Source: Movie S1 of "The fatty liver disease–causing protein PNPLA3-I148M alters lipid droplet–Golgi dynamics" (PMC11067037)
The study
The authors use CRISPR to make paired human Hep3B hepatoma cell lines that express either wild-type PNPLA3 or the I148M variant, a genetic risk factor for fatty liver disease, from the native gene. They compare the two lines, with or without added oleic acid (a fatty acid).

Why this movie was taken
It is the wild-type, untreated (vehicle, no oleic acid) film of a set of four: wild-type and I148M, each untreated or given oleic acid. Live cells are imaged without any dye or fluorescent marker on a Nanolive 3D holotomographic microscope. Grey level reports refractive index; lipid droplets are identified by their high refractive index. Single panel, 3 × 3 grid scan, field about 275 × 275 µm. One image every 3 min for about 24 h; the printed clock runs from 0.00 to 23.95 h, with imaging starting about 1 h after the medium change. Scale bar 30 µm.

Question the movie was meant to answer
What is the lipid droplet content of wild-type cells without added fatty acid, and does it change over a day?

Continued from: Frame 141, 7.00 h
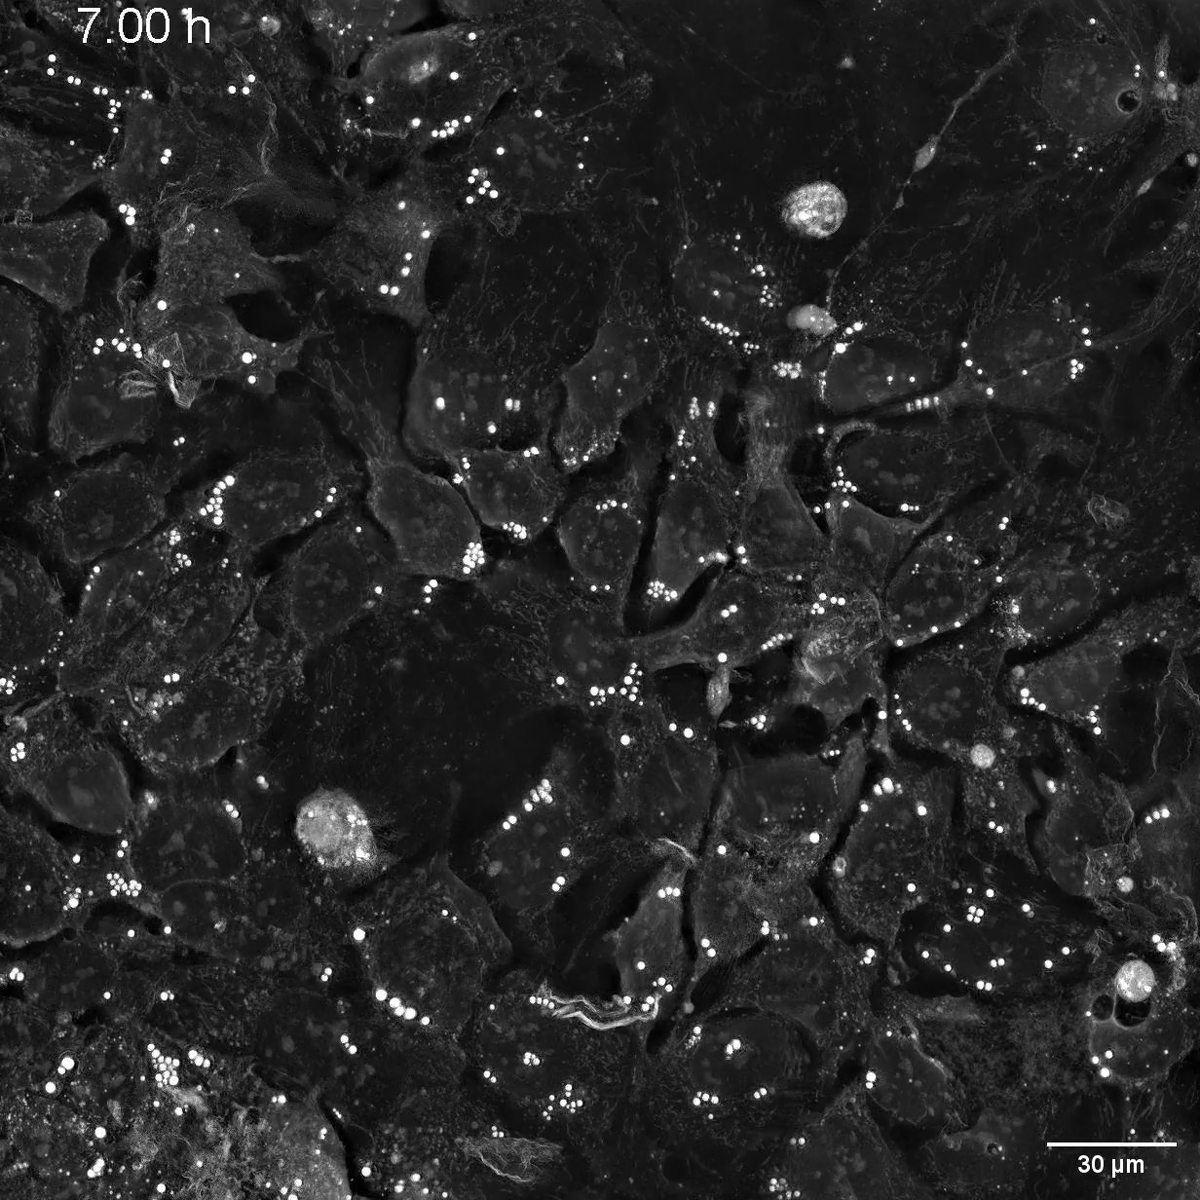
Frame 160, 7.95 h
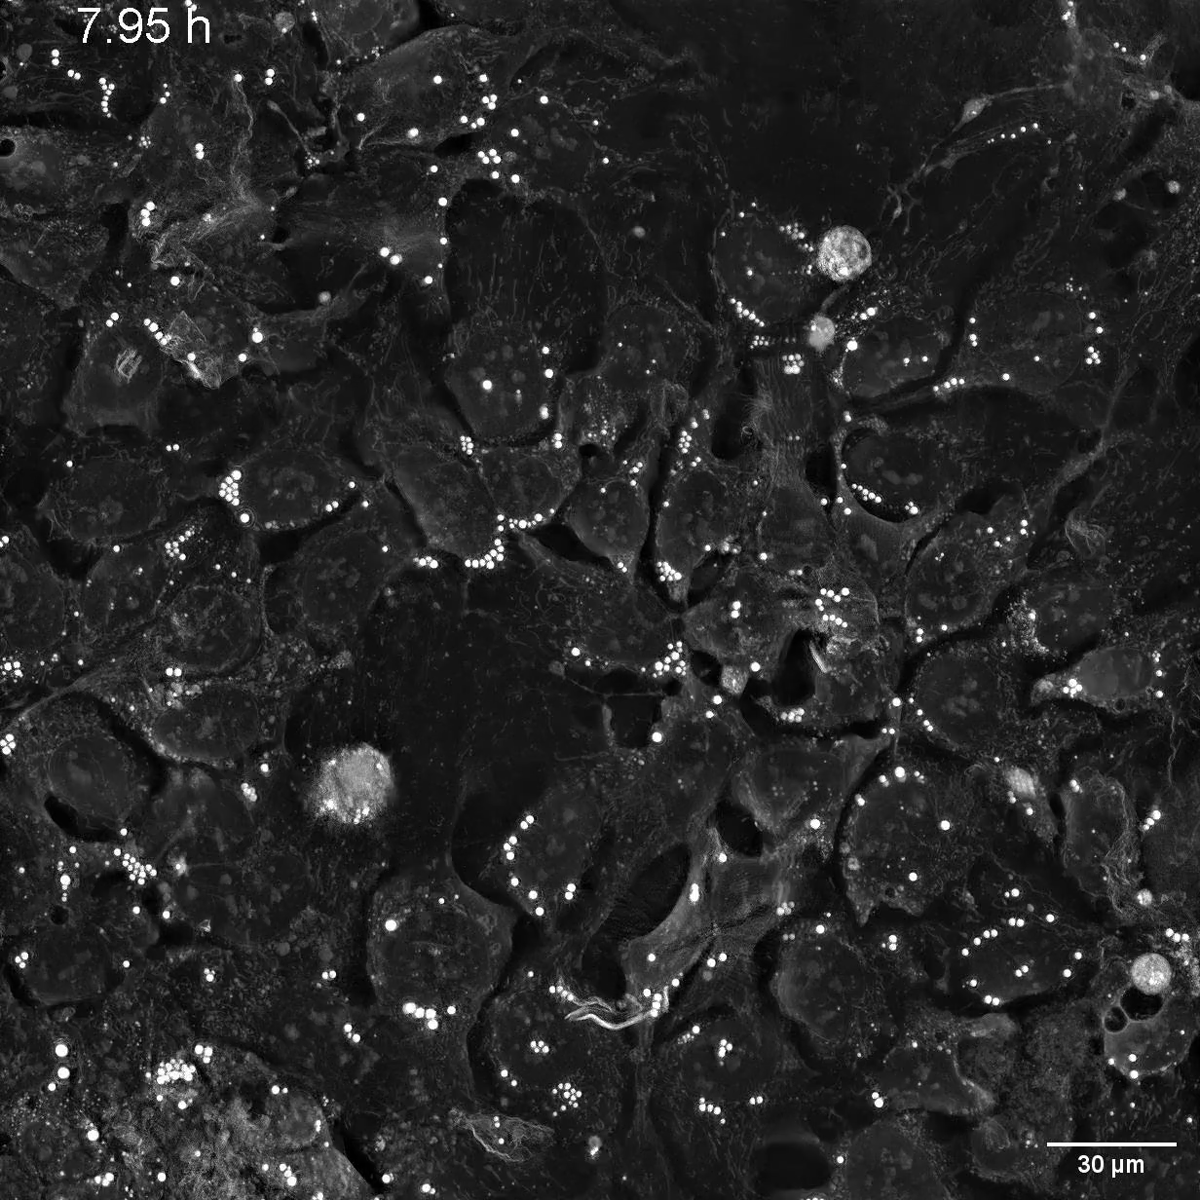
The cells keep redistributing a stable fat store as their edges change shape. The clearest case is on the upper margin of the central gap: a cell's tight clump of about ten droplets unrolls from about 7.3 h into a row along its lower edge, while the cell body broadens against its neighbour. Droplet size barely changes, and the extra countable droplets are probably ones that had been stacked, so this looks like unpacking rather than synthesis. Left of it, another cell's loose group draws into a compact cluster over the same hour.

At the lower-left margin, the flattened product of the rounded cell shows a dark cleft by about 7.35 h, with a smooth body on each side. Two re-spread daughters pressed together are the likeliest reading, which supports a division there.

At upper right, the long beaded process loses its lower attachment by about 7.65 h and shortens towards the cells above, probably a retraction fibre or migratory tail letting go. A droplet-bearing cell near the right margin shrinks into a dense, narrow body by 7.95 h; migration-related contraction or early mitotic rounding are both possible. The round dense cells drift without spreading.

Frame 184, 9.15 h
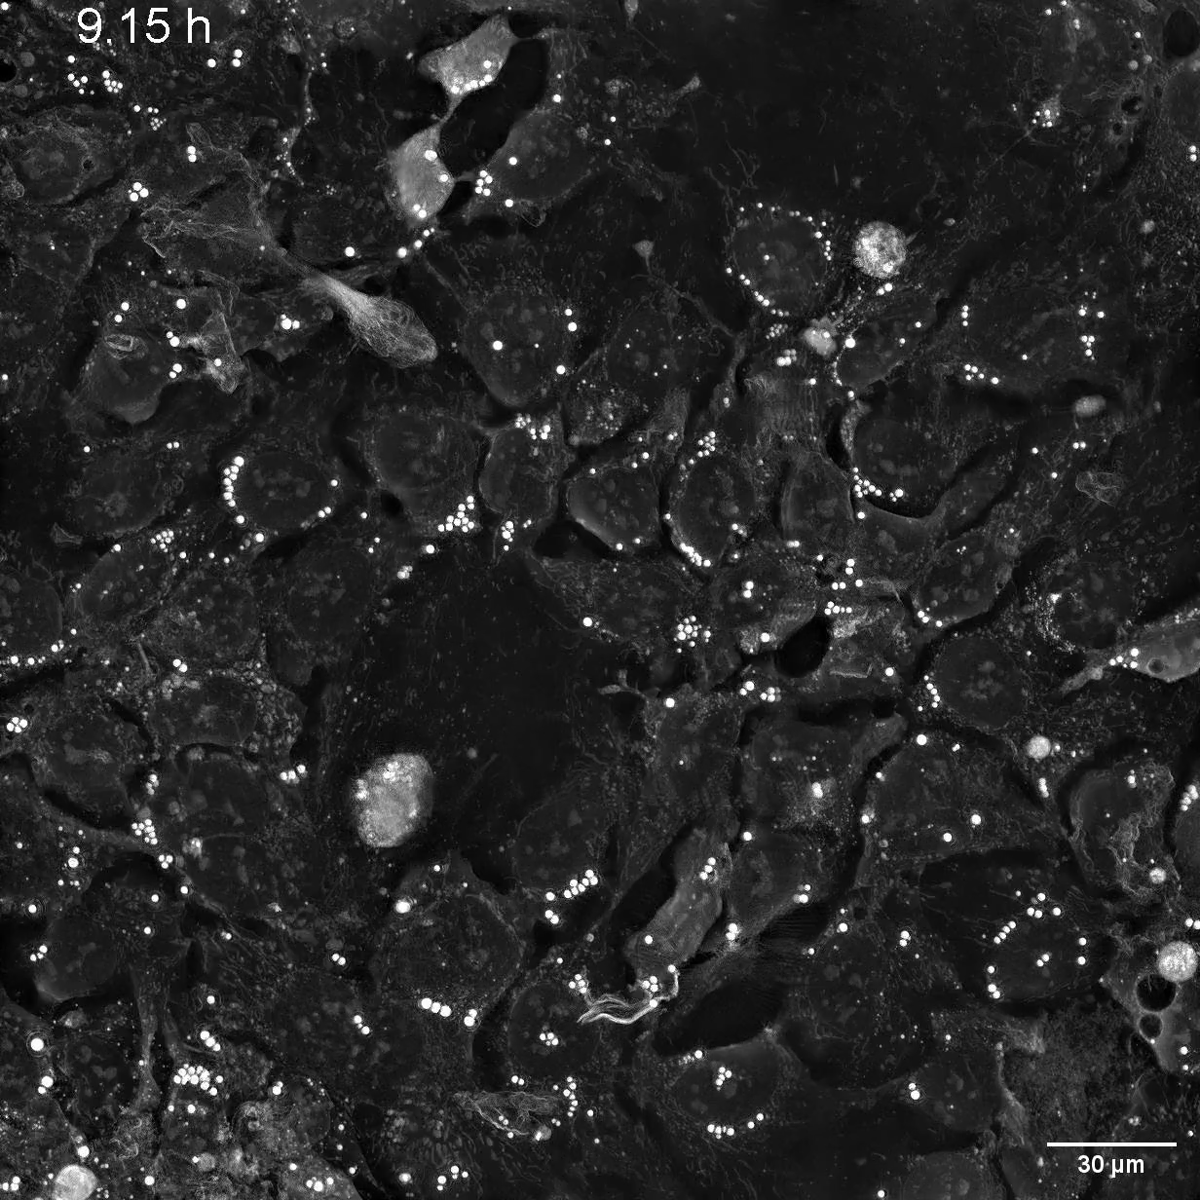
A spread cell near the top of the monolayer divides over this interval. It contracts into a dense triangular body by 8.55 h, is nearly spherical at 8.95 h, and by 9.15 h has become two dense bodies joined by a thin strand, probably a cytokinetic bridge. Both carry a few bright droplets, so this split shares the fat more evenly than the likely division at lower right.

The narrow cell near the right margin stays elongated and shifts outward, trailing a tapered tail, which favours migration over early mitosis. At upper left, a cell raises a club-shaped, fibrous process by 8.55 h that holds almost no droplets; it is probably a retracting, cytoskeleton-rich lamella.

Fat is again mainly repositioned. A compact cluster left of the gap opens into an arc around its nucleus, while the row on the gap's upper margin bunches, then separates into two groups as the neighbouring cells shift. Droplet size looks unchanged, with no clear net synthesis or lipolysis.

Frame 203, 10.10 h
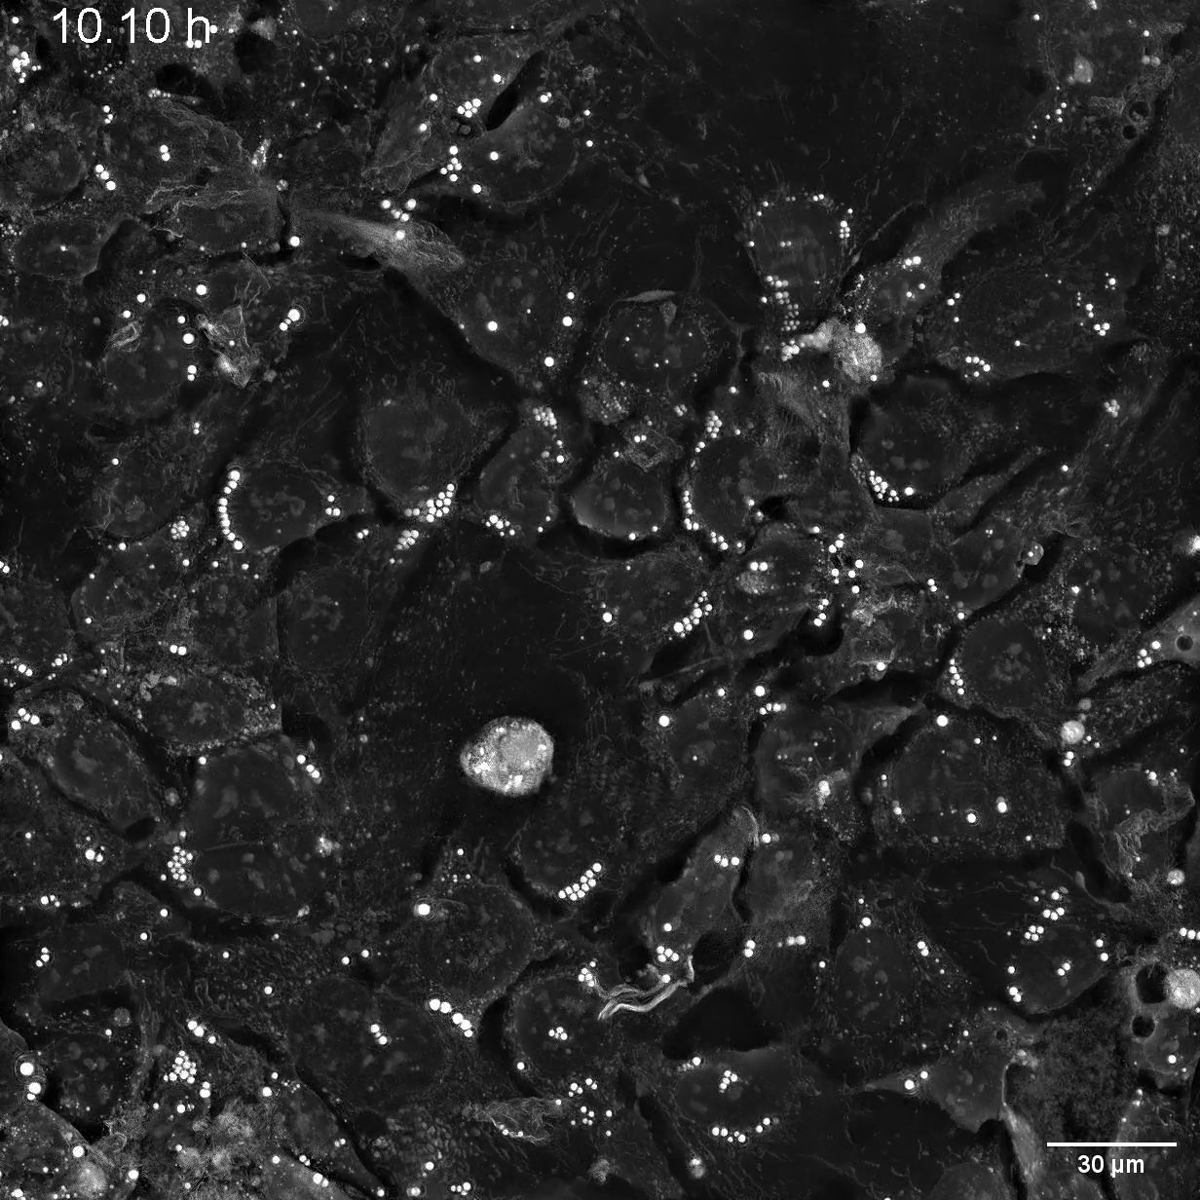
The division at the top of the monolayer completes: its two dense daughters are already thinning by 9.45 h and by 10.10 h have re-spread around a narrowing gap. This supports the earlier reading of cytokinesis. Each keeps several droplets, so mitotic rounding and recovery moved the inherited fat without visibly consuming it.

Elsewhere, droplets are again being unpacked and regrouped. In the cell right of the central gap, a tight rosette opens from about 9.45 h into a slanting row as a cleft widens between that cell and its lower neighbours. At upper right, a cell narrows and part of its perinuclear ring gathers into a stack at its lower end. Droplet sizes look similar, so there is still no clear net synthesis or lipolysis.

The dense round cell crosses about 25 µm of the central gap without spreading. The one at upper right instead meets a smaller dense body and forms a tapered mass by 9.80 h, perhaps through adhesion to it or to debris. The club-shaped process flattens into a fibrous wedge, consistent with a dynamic lamella.

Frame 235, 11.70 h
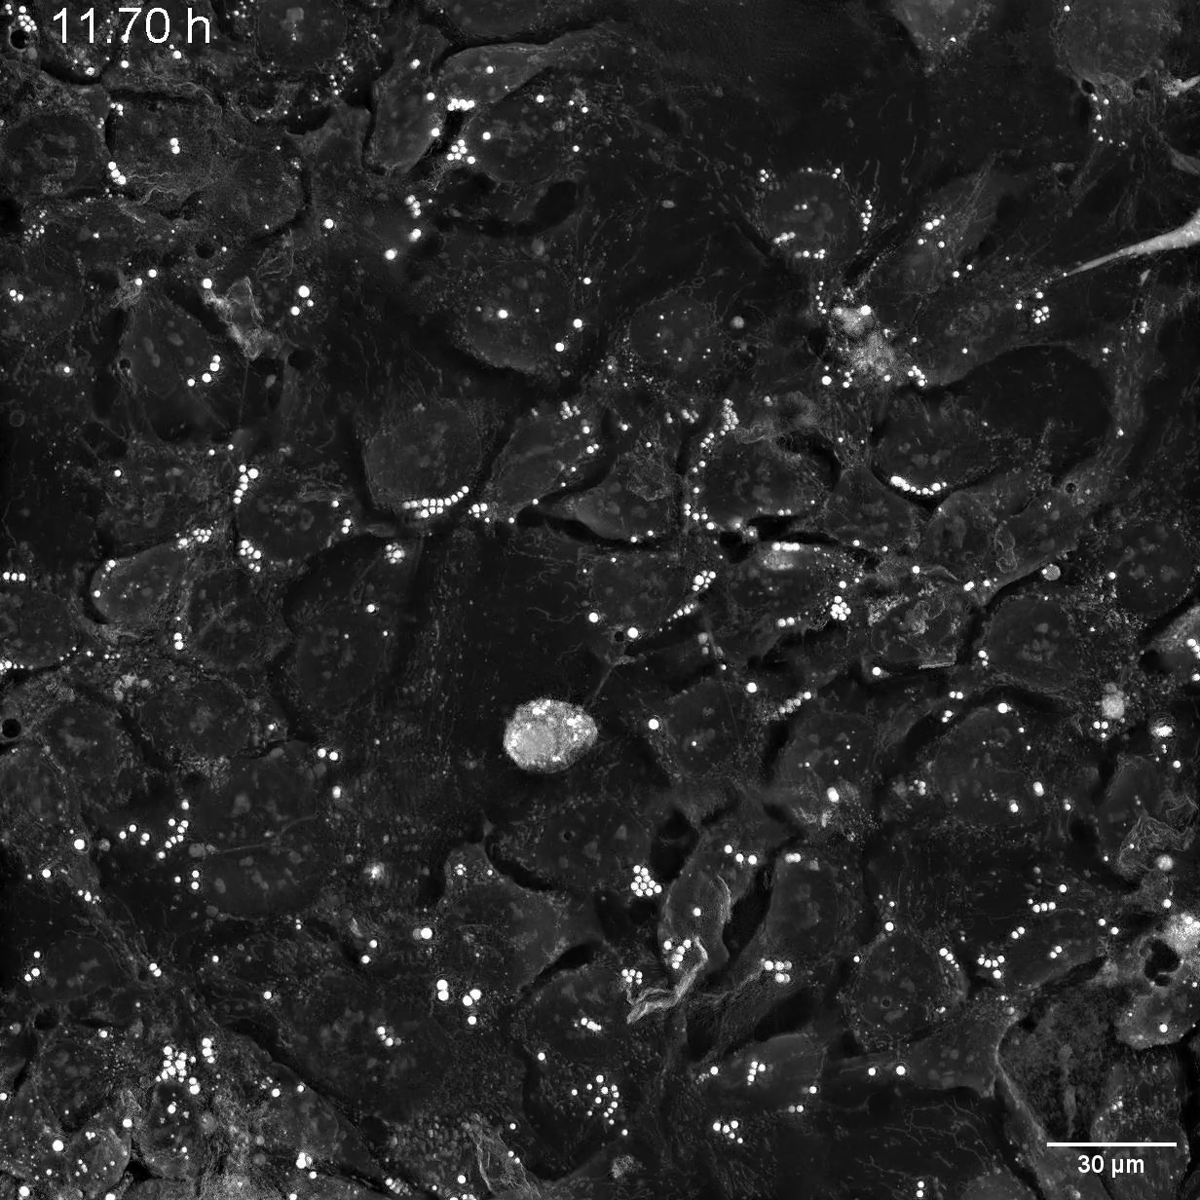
A droplet-rich cell at the left margin probably divides. It shows no outlined nucleus but a broad striped zone by about 10.6 h, which sharpens to a band, probably the aligned chromosomes, by about 11.0 h as the cell draws in on thin processes. By 11.25 h a smaller, round body remains in view, attached toward the field edge, and it is flattening by 11.45 h. A sister would lie outside the field, so cleavage itself is inferred. The visible body keeps many droplets throughout, so rounding does not visibly consume fat.

Elsewhere the cells regroup a stable store. Beneath the central gap, a cell's orderly row of about ten droplets loosens by 10.65 h and packs into a rosette by 11.70 h. The cell on the gap's upper margin does the reverse, its clump stretching into an arc under the nucleus. Droplet sizes stay similar, with no clear net synthesis or lipolysis.

Beside the rosette, curved folds form and fade over the elongated cell, probably reflecting actin remodelling. At upper right, the round body's mass breaks into granular clumps, favouring death or debris over a viable attaching cell. The dense cell in the central gap still does not spread.

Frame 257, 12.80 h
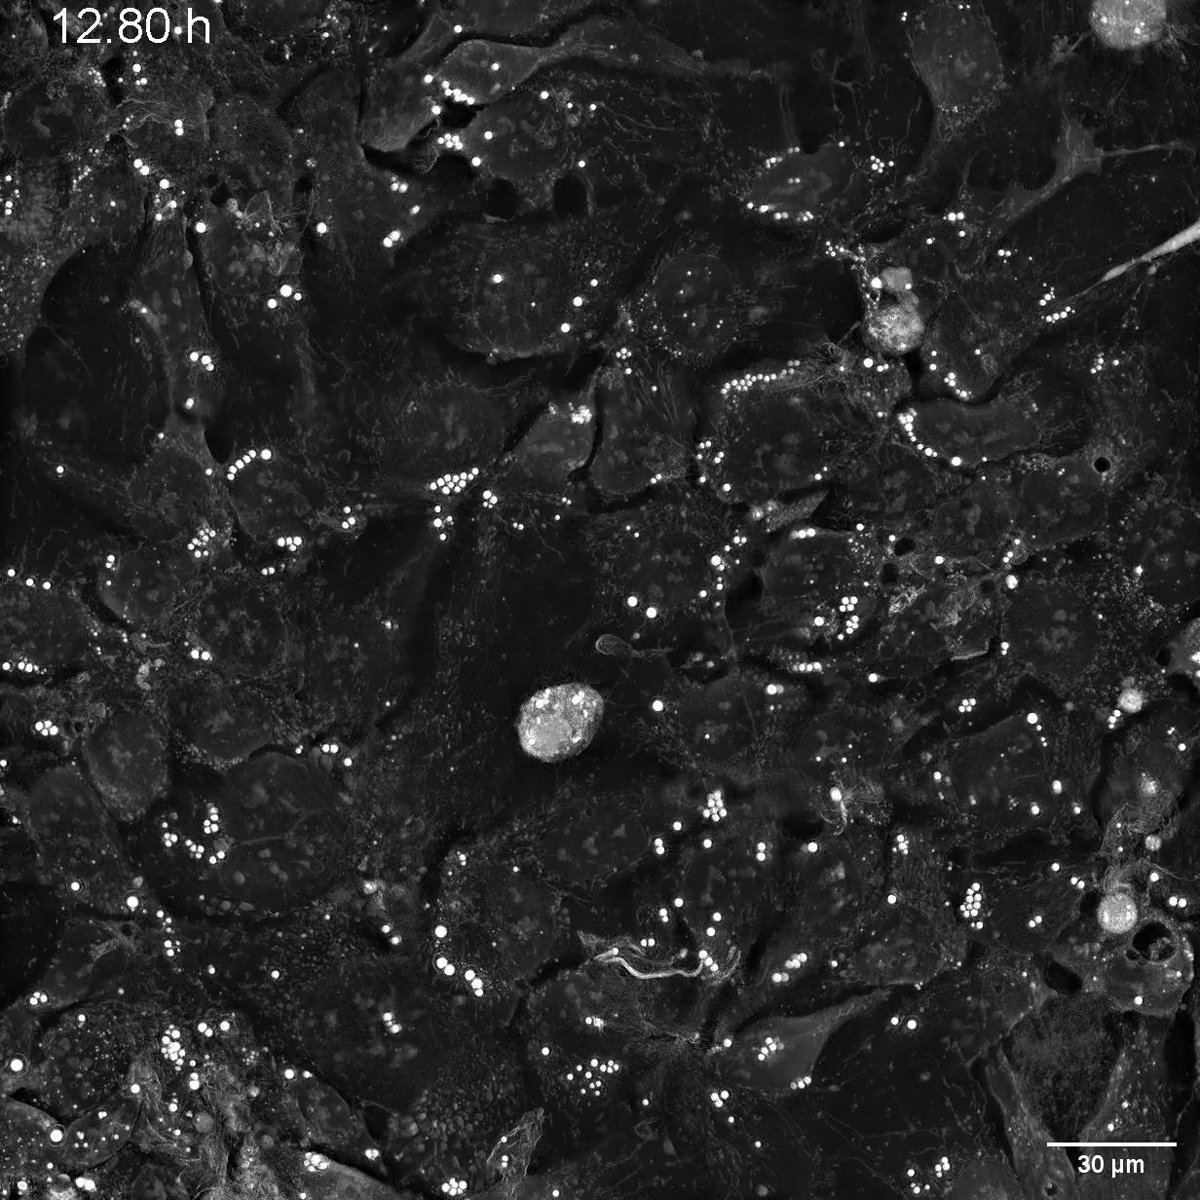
A spread cell at the top right of the field rounds up and is probably entering mitosis. It contracts to a dense, tapered body by 12.25 h and is nearly spherical by 12.80 h, but shows no chromosome band or cleavage yet, so detachment remains possible.

The cells again repack a roughly constant fat store. Right of the central gap, one cell's clump of more than a dozen droplets stays compact until about 12.4 h, then is drawn into a curved row along its upper edge by 12.80 h as the cell broadens. The arc on the gap's upper margin bunches instead, and loose droplets at lower right gather into a rosette. Beneath the gap, the earlier rosette stretches into a column by 12.30 h and regathers as a smaller cluster by 12.80 h, with a few droplets left trailing, while neighbouring cells spread and close the clefts. Similar droplet sizes argue against clear net synthesis or lipolysis.

The granular mass at upper right re-forms two compact lumps by 11.90 h, so its earlier break-up was not final disintegration, although it still does not spread.

